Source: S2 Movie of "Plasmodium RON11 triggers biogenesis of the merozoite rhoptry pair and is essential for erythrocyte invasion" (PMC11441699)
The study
The authors made a conditional knockdown line of the malaria parasite P. falciparum (RON11apt, tetR-DOZI system), in which RON11 is made only when anhydrotetracycline (aTc) is present, and test what RON11 does in the blood-stage cycle inside human red blood cells.

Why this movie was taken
It is the knockdown half of a live-imaging pair on recently egressed merozoites and red blood cells; S1 Movie is the control with aTc. Here parasites were grown without aTc for 48 h. (One line of the caption says "with aTc"; the caption heading and the paper's text say without.) Single panel, greyscale, apparently transmitted light, with no fluorescent marker visible. The white arrowhead marks the merozoite to follow, beside a host red blood cell. The printed clock runs from 00:00 to 05:26, apparently min:s, so about 1 s per frame over 327 frames. Scale bar 5 µm.

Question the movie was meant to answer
When RON11 is depleted, how does a merozoite interact with a red blood cell, and what happens to each of them over time?

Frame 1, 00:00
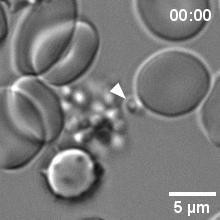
The system is the short extracellular step of the *Plasmodium* blood cycle, when merozoites freed from a burst schizont must enter new red blood cells. In other work, a merozoite attaches and deforms the host membrane, points its apex at it, and discharges its rhoptries. Rhoptry neck (RON) proteins inserted into the host membrane bind AMA1 on the parasite to form a tight junction, and an actomyosin motor drives the parasite through within tens of seconds. The host often then turns spiky (echinocytosis) and later recovers. RON11 is a rhoptry protein; depleting it tests which of these steps depend on it.

Here egress has already happened: a loose cluster of refractile, micron-sized bodies, probably merozoites, surrounds a dark clump that is most likely hemozoin in the residual body. The marked merozoite, just over 1 µm across, sits at the edge of a red cell about 8 µm wide. That host is smooth and round, with no clear indentation or spikes, so the pair appears to be at early contact; its apex cannot be resolved. Beside the cluster, another red cell is already a compact sphere about 5 µm wide with short projections, resembling a sphero-echinocyte. Earlier parasite contact could explain it, but its history was not filmed.

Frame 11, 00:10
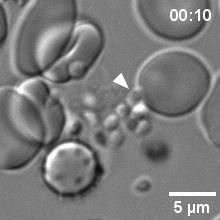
The merozoites are dispersing and engaging several red cells, so RON11-depleted parasites can still reach hosts and, it seems, bend their membranes. The cluster loosens over these ten seconds, and the dark clump drifts off as one compact unit, which supports the residual-body reading. The marked merozoite stays at its host's edge, shifting about 1 µm along it; by 00:10 the host rim is slightly flattened there, a weak deformation at most.

The clearest response is in the neighbours beside the cluster. One is smooth until about 00:06, and by 00:09 a groove runs into it from a merozoite-sized body at its edge, setting off a lobe. The other, already creased along its middle, narrows as a second body lands on its rim between 00:08 and 00:10, which a tilt of the cell could also produce. In other work, strong deformation needs adhesins gripping the host while the parasite's actomyosin motor pulls, before a tight junction forms (PMC4344246). Those functions are therefore probably intact here. No entry is visible, and the already sphered cell stays spiky.

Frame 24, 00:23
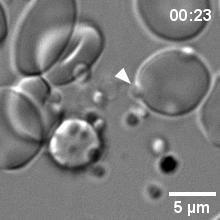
The merozoites are sorting into those that hold onto red cells and those that drift off, so adhesion works without abundant RON11, but no entry is visible yet. The marked parasite keeps its place at the host's edge within about half a micron while loose neighbours scatter, which argues for real binding. The host stays round apart from a slight flattening at the contact. Pale spots come and go over it, one ending on the far rim; they could be brief membrane dimples or other merozoites out of focus.

The sphero-echinocyte moves about 2.5 µm toward the deformed neighbours from around 00:15, turning as its surface bumps change position. Several merozoites sit on its rim, and at least one stays with it as it moves. Their pulling may contribute, although flow could do the same. The red cell beside it keeps its groove, with the merozoite still at the mouth, and its lower edge becomes irregular where small bodies touch it. The creased cell partly relaxes, its own merozoite still at the edge. Elsewhere, pre-invasion deformation lasts from a fraction of a second to several seconds (PMC4344246), so a groove held for some 14 s is unusually persistent.

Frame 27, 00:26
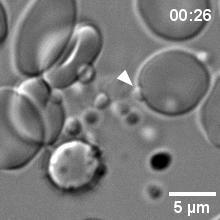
The marked merozoite is still bound and still outside, and it probably pulls on its host again. At 00:25 the rim at the contact notches inward, then is round again a second later with the parasite on its outer side. So brief a dent fits a weak motor-driven tug better than entry, though a small focus or position change could exaggerate it.

On the same host's far rim, the pale body travels nearly 2 µm along the membrane and ends protruding beyond it. That makes it probably a second merozoite gliding or rolling rather than a dimple.

The sphero-echinocyte swings back about 2 µm, reversing its earlier move, and leaves behind one parasite that had seemed attached. That contact was therefore loose, and merozoite pulling is a weaker explanation for the earlier movement. Its neighbour regains a smooth lower edge as it leaves, so crowding probably shaped that part, but the groove beside the attached merozoite stays, which points to a local grip. The other neighbour creases more sharply, its merozoite still at the edge. No entry is visible.

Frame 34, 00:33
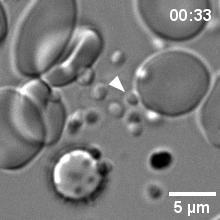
The merozoites are still searching and sampling hosts, and none enters. The marked parasite shifts about 0.7 µm and now sits as a distinct sphere just outside its host's rim, which stays round and smooth. Its contact is therefore mobile, with no visible sign of a tight junction drawing it in.

Another pale body moves over this host from near its centre to the rim above the marked parasite, about 3.6 µm net in six seconds. That average matches the 0.6 µm/s gliding speed reported for *P. falciparum* merozoites (PMC13212327), but the path is erratic: it first drops toward the lower rim, then jumps more than 2 µm in one second and doubles back. A loosely held or free parasite diffusing over the cell fits better than steady motor-driven gliding, if it is one body throughout. Such travel makes a membrane dimple unlikely. A free merozoite settles on the lower rim, while the one on the far rim apparently detaches toward the neighbouring cell.

The creased cell keeps reshaping with its merozoite attached. The sphero-echinocyte turns and shows more spikes along its edge, perhaps simply because it rotated.

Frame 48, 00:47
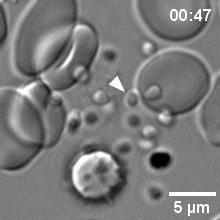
The marked merozoite remains bound but outside after 47 s; elsewhere, first contact to full entry takes only about 20 to 25 s on average (PMC4344246). It stays within about half a micron of the same rim site, while the host remains smooth and unspiked. A second parasite arrives beside it by 00:38, works down the rim, and by 00:47 appears as a sharp oval over the host. That overlap could mimic entry, but without a visible membrane constriction it is probably lying on the surface.

Another merozoite seems to cross the host's face to its lower rim at up to 0.9 µm/s, then stays there. Unattached merozoites move about as fast, as expected for micron-sized bodies in Brownian motion, so speed alone does not show gliding.

The creased cell opens into a smoother bend with its merozoite still in contact, so its change of shape is partly reversible, while its neighbour keeps a groove beside its own attached parasite. The sphero-echinocyte stays spherical and spiky, swinging about 4 µm toward the residual body, then partly back; flow, rolling or parasite pulling could move it.

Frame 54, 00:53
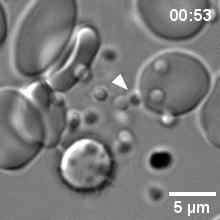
The marked host is collecting more RON11-depleted merozoites, but still takes none in. The marked parasite stays within a fraction of a micron of the same rim site, now small and dark, probably from a focus change. A free merozoite touches the upper rim at 00:48, lingers there, and lies over the cell by 00:53, while another holds the lower rim. The parasite that seemed to overlap the host at 00:47 remains over it, now rounder; this view cannot separate surface from interior, but no constriction or host spiking supports entry.

The sphero-echinocyte swings about 2 µm toward the residual body, then springs back about 3 µm between 00:52 and 00:53, blurring and turning. Two dark bodies stay fixed while it covers and uncovers them, so they are probably merozoites stuck to the glass. That further weakens my suggestion that parasites at its rim pull it along; flow or rolling is likelier. The folded cell narrows again, its merozoite still attached.

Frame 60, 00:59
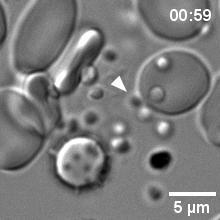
Contacts on the marked host are being sorted further: some RON11-depleted merozoites stay and others let go. The marked parasite keeps its rim site on a smooth, round cell. The one on the lower rim detaches by 00:59, over 1 µm clear, so that binding was reversible. A loose merozoite from beside the marked parasite reaches the lower rim. The two bodies over the cell barely move, suggesting firm hold, but whether they are above or inside is still unresolved.

The strongest host response is in the grooved red cell between the creased cell and the sphero-echinocyte. It crumples within a second, by 00:54, and its free edge turns uneven beside a small dark body. It has held a merozoite at its groove since about 00:09, roughly 45 s. Elsewhere, echinocytosis starts some 50 to 60 s after first contact in successful invasions (PMC4344246), so this may be the start of that response; tugging or crowding could add to it. The other neighbour straightens into a dumbbell, like a biconcave disc on edge, its merozoite still attached, so much of its creasing is probably tilt. The sphero-echinocyte turns, still spiky.

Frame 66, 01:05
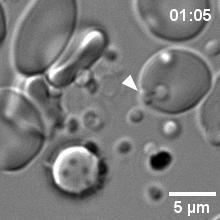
The marked merozoite is moving from its host's edge onto or into it, the first change that could be the start of entry. Until 01:04 it sits just outside the rim while loose merozoites jostle beside it. Within the next second it shifts inward by about 1 µm and appears as a small, mottled dark body overlapping the cell, next to the round body already there. A step this abrupt fits a motor-driven pull or the parasite rolling onto the membrane. An invading merozoite elsewhere usually takes longer to pass its tight junction, and no constriction or host spiking is visible, so whether it is inside remains open.

The neighbour beside it comes away from the rim, another reversible contact. On the tilting dumbbell cell, the attached merozoite moves with its host, supporting firm binding, and a second arrives beside it. The sphero-echinocyte shifts about 1 µm and uncovers a stationary dark body, probably a glass-bound merozoite; its other dark spots travel with it, as surface projections would.

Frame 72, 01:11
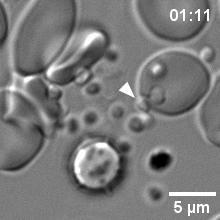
The marked RON11-depleted merozoite is back at its host's edge, so the inward shift at 01:05 was not lasting entry. By 01:06 a rounded body sits at the rim again, but at 01:08 dark material again overlaps the cell just inside the contact for about a second, and at 01:11 the parasite straddles the rim, about 0.8 µm along from its earlier site. Short, repeated excursions fit a parasite that tugs or rolls on the membrane without being drawn in, though overlap with the free merozoites jostling there could exaggerate them. Elsewhere, pre-invasion deformation also comes in waves (PMC4344246). The host stays smooth and unspiked, which suggests adhesion holds without commitment to a tight junction.

Other contacts remain mobile: the parasite near the upper rim slides about 1.5 µm over the cell, while another touches the rim nearby. The rounded body beside the marked site barely moves, and its depth is still unresolved.

The sphero-echinocyte stays put until 01:10, then swings about 2 µm within a second. Dark patches now seen over it match where two bodies lay at its edge, probably glass-bound merozoites it has covered. Its abrupt shift therefore looks more like flow or rolling than parasite pulling.

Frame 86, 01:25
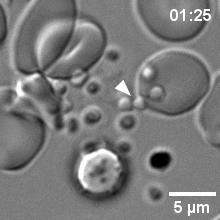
The marked merozoite is still held at its host's edge at 01:25, well past the usual entry time, with no sign of internalisation. Loose merozoites jostle around it, and one ends beside it. The host rim near the contact looks slightly drawn toward the parasite, perhaps a weak membrane pull, but no constriction or spiking follows.

Other contacts on this host differ in strength. The merozoite at the far upper rim lies against it at 01:13, then drifts away by 01:20, so that binding was reversible. The one near the upper rim slides about 1 µm toward the edge, while the rounded body beside the marked site stays put.

The crumpled neighbour is now contracting: between 01:11 and 01:25 it draws in from a broad, folded sheet to a compact, angular body, leaving thin points behind its retreating edge. It still has merozoites at its edge. Progressive shrinkage of the whole cell fits echinocytosis better than local tugging, so one host is probably responding before the marked one does.

The dumbbell cell swings open between 01:16 and 01:20 into a disc with a central dimple, so its earlier shapes were mostly tilt. Its merozoite stays at the rim, so adhesion there looks firm. The sphero-echinocyte stays spherical with no recovery.

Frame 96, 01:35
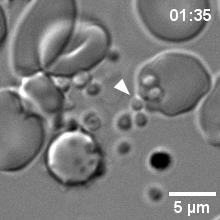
The marked host is now losing its smooth shape, its strongest response so far. Its outline turns angular from about 01:30, and by 01:35 the rim is flattened above the contact, wavy along the lower edge and cornered on the far side. Because the change spreads well beyond the contact and builds over several seconds, it may be the start of echinocytosis. Elsewhere, that response follows rhoptry discharge or RH5-basigin binding, with calcium entry and cytoskeletal change, so some apical secretion may still occur. Strong pulling by attached parasites could also buckle the membrane, and no clear spikes have formed.

The marked merozoite stays outside at the rim, beside a small notch, while its loose neighbour slips around it and ends about 1.5 µm away. The upper body over the host slides about 1 µm to meet the lower one, so either could be contributing to the deformation. The sphero-echinocyte swings about 3 µm, uncovering a stationary merozoite again, and remains spherical.

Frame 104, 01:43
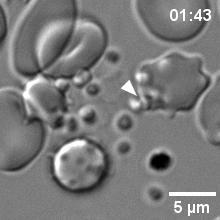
The marked host is turning into an echinocyte while its merozoites remain at the edge, which supports the early echinocytosis I suspected at 01:35. A small projection forms on the lower rim by about 01:38, then scallops spread quickly. By 01:43 blunt points ring most of the cell, including the far side from the marked parasite, so local pulling alone is now a poor explanation. Elsewhere, this shape change is linked to apical secretion and calcium entry. RON11-depleted parasites can therefore probably still trigger the host, although several merozoites touch this cell and the one responsible cannot be named.

The marked merozoite is still outside. Its loose neighbour closes in around 01:39 and the two become hard to tell apart; a refractile body then protrudes from the contact. The upper body moves nearly 1 µm to the rim, so it is more likely attached to the surface than internalised. The earlier sphered cell turns and stays spherical, perhaps showing a later stage of this response.

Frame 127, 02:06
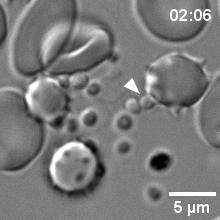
The marked host is advancing from a scalloped echinocyte toward a sphero-echinocyte, while its merozoite is still outside. Between 01:43 and 02:06 its body rounds up and narrows from almost 8 to about 6.5 µm, and the blunt scallops become fine, sharp spikes; most of the shrinkage falls before 01:55. In other work, calcium entry weakens the cytoskeleton's hold on the membrane and opens potassium channels, so the cell loses water; similar changes probably drive this.

The two bodies merged at the contact separate clearly by about 01:58. The marked merozoite stays at the rim as the host draws inward, with its neighbour on the outer side, so its attachment survives the shape change. That fits signalling to the host without entry. The two parasites that lay over the cell end up as pale bodies along the retreating rim above the contact; whether either is inside cannot be seen.

The contracted neighbouring cell completes the same change: it rounds up to about 4.5 µm and carries knobs along its edge by about 01:55, merozoites still beside it. Two hosts have therefore now spiked with parasites outside them. The first sphered cell remains spiky, with no recovery.

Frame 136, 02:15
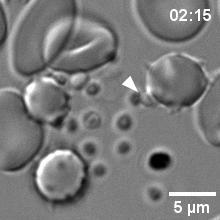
The fast phase of the marked host's shape change is ending: it narrows only slightly, from about 6.5 to just over 6 µm, and keeps its main spikes, with no sign of recovery. The marked merozoite looks fainter but remains outside against the rim; its neighbour shifts about 0.7 µm and stays beside it, its changed contrast probably reflecting focus.

One of the pale bodies on the rim above the contact comes away between 02:10 and 02:12. It turns refractile at the upper rim, then blurs as it moves over the cell by 02:15, about 2 µm in all. It is probably one of the merozoites that had lain on this host, letting go after the cell spiked, so it had not entered. A small pale spot stays fixed at the rim just above the marked parasite; it could be the other merozoite or a membrane fold.

The older sphero-echinocyte drifts about 1.5 µm, leaving behind two merozoites that had looked attached; they hardly move, as glass-bound parasites would. The dimpled cell's rim also moves away from a nearly stationary merozoite, so that parasite may be held partly by the glass rather than firmly by the cell.

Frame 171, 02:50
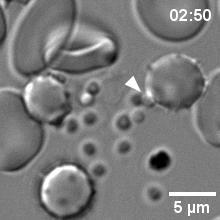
The marked host is settling as a sphero-echinocyte: its outline becomes rounder, its long points give way to shorter, more closely spaced ones, and it stops shrinking at about 6 µm by 02:35. The water loss and membrane remodelling behind spiking have probably nearly run their course, and there is no recovery.

A pale, defocused spot roams over the cell throughout, from the upper rim to the far side and back to the centre, at first by up to 1.5 µm in a second. A central dimple would not travel like that, so it is probably the merozoite that left the rim, now loosely held or free above the cell. Its host contact was therefore reversible.

The marked merozoite and its neighbour stay together outside the rim throughout, with no sign of entry 35 s later. Most other merozoites barely move, so they are probably stuck to the glass. A few refractile ones still wander; one rests beside the upper rim of the spiky host for several seconds from 02:31, then moves on, so it forms no lasting bond.

The first sphered cell turns and drifts nearly 2 µm, mostly after 02:44, still spiky. The dimpled cell tilts edge-on again without spiking.

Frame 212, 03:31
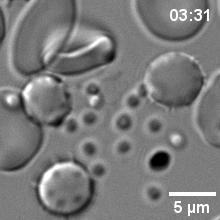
The marked host has reached a near-stable sphero-echinocyte while its RON11-depleted merozoite remains outside, so signalling to the red cell still appears uncoupled from entry. The cell stays about 6 µm wide, and fine, short points persist around the rim, with no recovery.

The pale body that had roamed over this host leaves it. It nears the lower rim, crosses it at about 03:05, and by 03:09 is a refractile merozoite about 2 µm from where it crossed, moving toward the large neighbouring red cell. A parasite had thus been on or just above the spiked cell and gone free again, without entering. The large cell it reaches stays smooth, so brief contact is not enough to trigger spiking.

Between 03:07 and 03:09 the marked merozoite shifts nearly 1 µm along the rim, pivoting about its neighbour, then holds there, unlike a parasite drawn inward by a tight junction. The arrowhead is not drawn after 03:09, so its identity from here rests on following it frame by frame.

Another merozoite leaves its partner, settles about 1.9 µm away by 03:04 and then stays put, probably stuck to the glass. The first sphered cell turns, showing spaced dark spots and hair-like rim projections, which supports reading its spots as spikes rather than parasites.

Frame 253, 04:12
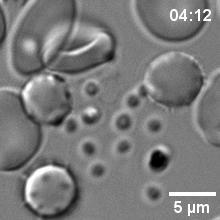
The marked host has settled as a sphero-echinocyte, showing neither recovery nor entry by its merozoite. Over these 41 s it stays about 6 µm wide and keeps its fine rim points, so the membrane and volume changes behind spiking appear to have run their course without reversing.

The marked merozoite, however, is not still. It shifts slightly outward for a moment near 03:40, swings about 1.5 µm along the rim between 03:47 and 03:50, rocks there for some 20 s, and swings back between 04:10 and 04:12. Its neighbour meanwhile stays fixed within about 0.2 µm, and the two keep 1.5 to 1.8 µm between centres, so the marked parasite is rolling around its neighbour against the host. Its grip on the host is therefore loose, as adhesion without a junction would be, while the neighbour is probably stuck to the glass.

A refractile free merozoite touches the lower rim of the spiky host, then is back near the residual body by 03:58, so it makes at most a brief contact. Another reaches a stationary merozoite by 03:45 and stays over it, while a third drifts across a large red cell, which stays smooth. The first sphered cell drifts about 1.7 µm, mainly after 03:58, leaving a merozoite beside it behind; it too shows no recovery.

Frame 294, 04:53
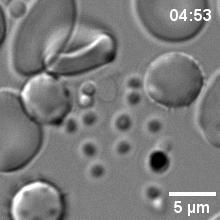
The marked merozoite now appears to let go of its host, which stays spiky, so the two separate without entry. Between 04:12 and 04:15 the parasite swings a little over 1 µm away from the rim, still pivoting around its fixed neighbour, then holds still with roughly half a micron of clear gap. Its remaining anchor is probably the neighbour or the glass, though a tether too thin to see could persist. Without a completed tight junction, nothing would lock it to the host, and adhesion alone could fail like this.

The host keeps its width of about 6 µm, its fine points and a pale spot inside the rim near the former contact. Its shape therefore does not depend on close contact with this parasite; any trigger was probably delivered earlier. The spot could be a fold or a second merozoite retained there; nothing here tells them apart.

Refractile merozoites still move among stationary ones: one leaves a partner by 04:39 and settles against another, suggesting loose parasite-parasite contact or chance diffusion. The first sphered cell drifts about 2 µm, still spiky.

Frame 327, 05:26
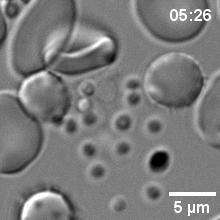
The system ends with adhesion and host signalling uncoupled from entry: the marked host remains a sphero-echinocyte while its merozoite stays outside, about half a micron from the rim. The cell keeps its width of just over 6 µm and its fine points, and the parasite does not re-attach. Nearly four minutes after spiking began, there is no recovery; elsewhere recovery often takes longer, so the movie cannot say whether this change is permanent.

The other two spiked cells also stay rounded and bumpy while they rock and turn. A dark body on the lower rim of the smaller one barely moves as that cell shifts, so it may be a merozoite held partly by the glass. Refractile merozoites still wander: one pauses between two stationary parasites, then leaves by 05:20.

The sequence fits failure after attachment and host signalling, probably before a stable tight junction or motor-driven entry. Rhoptry discharge is not visible here, so its role needs the control and direct assays.

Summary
After egress, a merozoite must grip a red cell, discharge its apical organelles, form a tight junction and drive itself in. Under RON11 knockdown the early contacts still occur. The marked merozoite is on its host at 00:00 and stays at or near the rim as others arrive, slide or leave. Deformation there is weak: a brief dent at 00:25, one-second inward shifts at 01:05 and 01:08 that reverse, and slight flattening by 01:25. A neighbouring cell is grooved more strongly beside a merozoite from about 00:09.

That neighbour crumples at 00:54, contracts by 01:25 and is knobbed by about 01:55. The marked host turns angular from about 01:30, scalloped by 01:43 and spiky by 02:06, shrinking from almost 8 to about 6 µm by 02:35. Water loss and cytoskeletal change, as in other echinocytosis, probably drive this. The marked merozoite stays outside, rolls around a fixed neighbour, separates by 04:15 and does not return. A third cell was spiky from the start. None recovers by 05:26, while larger neighbours stay smooth.

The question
The movie answers this partly. The marked merozoite attaches, deforms its host weakly, stays outside and separates; the host becomes a lasting sphero-echinocyte. Frames 00:00, 00:47 and 01:25 show contact, 01:43 to 02:15 spiking, and 04:12 to 05:26 separation. In the control (S1), the marked merozoite settles on its host by 00:18, fades into it by about 00:40, and the host scallops from about 01:08. The knockdown failure therefore probably falls after attachment and host signalling, but before or during stable junction formation or entry.

Rhoptry discharge and the junction cannot be seen. Of two bodies over the host at 01:25, one probably leaves the rim at 02:11, roams over the cell and departs as a free merozoite by 03:09. The other is lost near a pale spot that persists inside the rim, so its entry is not strictly excluded. One event per condition cannot assign the failure to RON11.

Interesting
1. Spiking without visible entry. Elsewhere, blocking AMA1-RON2 binding stops invasion but not echinocytosis, whereas blocking RH5-basigin stops both (PMC4344246), and merozoites lacking RAMA deform cells but never spike them (PMC6750612). RON11-depleted parasites may therefore still bind basigin and release some rhoptry content. Several merozoites touched this host; one anchored over it from about 00:48, some 40 s before spiking, so the marked one need not be the trigger. Moderately sure. Test with calcium dye in red cells, RH5-blocking antibody, and staining for secreted rhoptry proteins.

2. Late separation from a host that stays spiky. The gap opens about 2.5 min after spiking is obvious, after the parasite has swung back and forth along the rim, which suggests the bond was adhesive rather than a locked junction. The neighbour or the glass may have pulled it away. Low to moderate confidence. Test with optical tweezers, and with RON4 and AMA1 imaging at the contact.

3. Strong, lasting shrinkage. The marked host loses about 40% of its projected area within a minute of turning angular; the S1 host stays a scalloped disc and loses less than 10% over a similar time. Recovery elsewhere takes 5 to 10 min, but failed entry with AMA1-RON2 blocked can leave echinocytes unrecovered at 30 min (PMC4344246), perhaps from rhoptry lipid left outside or an unsealed membrane. The already spiky cell is weak evidence, because S1 also has spiky cells from its first frame. Low confidence, one host each. Test by measuring host area and recovery in many events with and without aTc, and by filming longer.

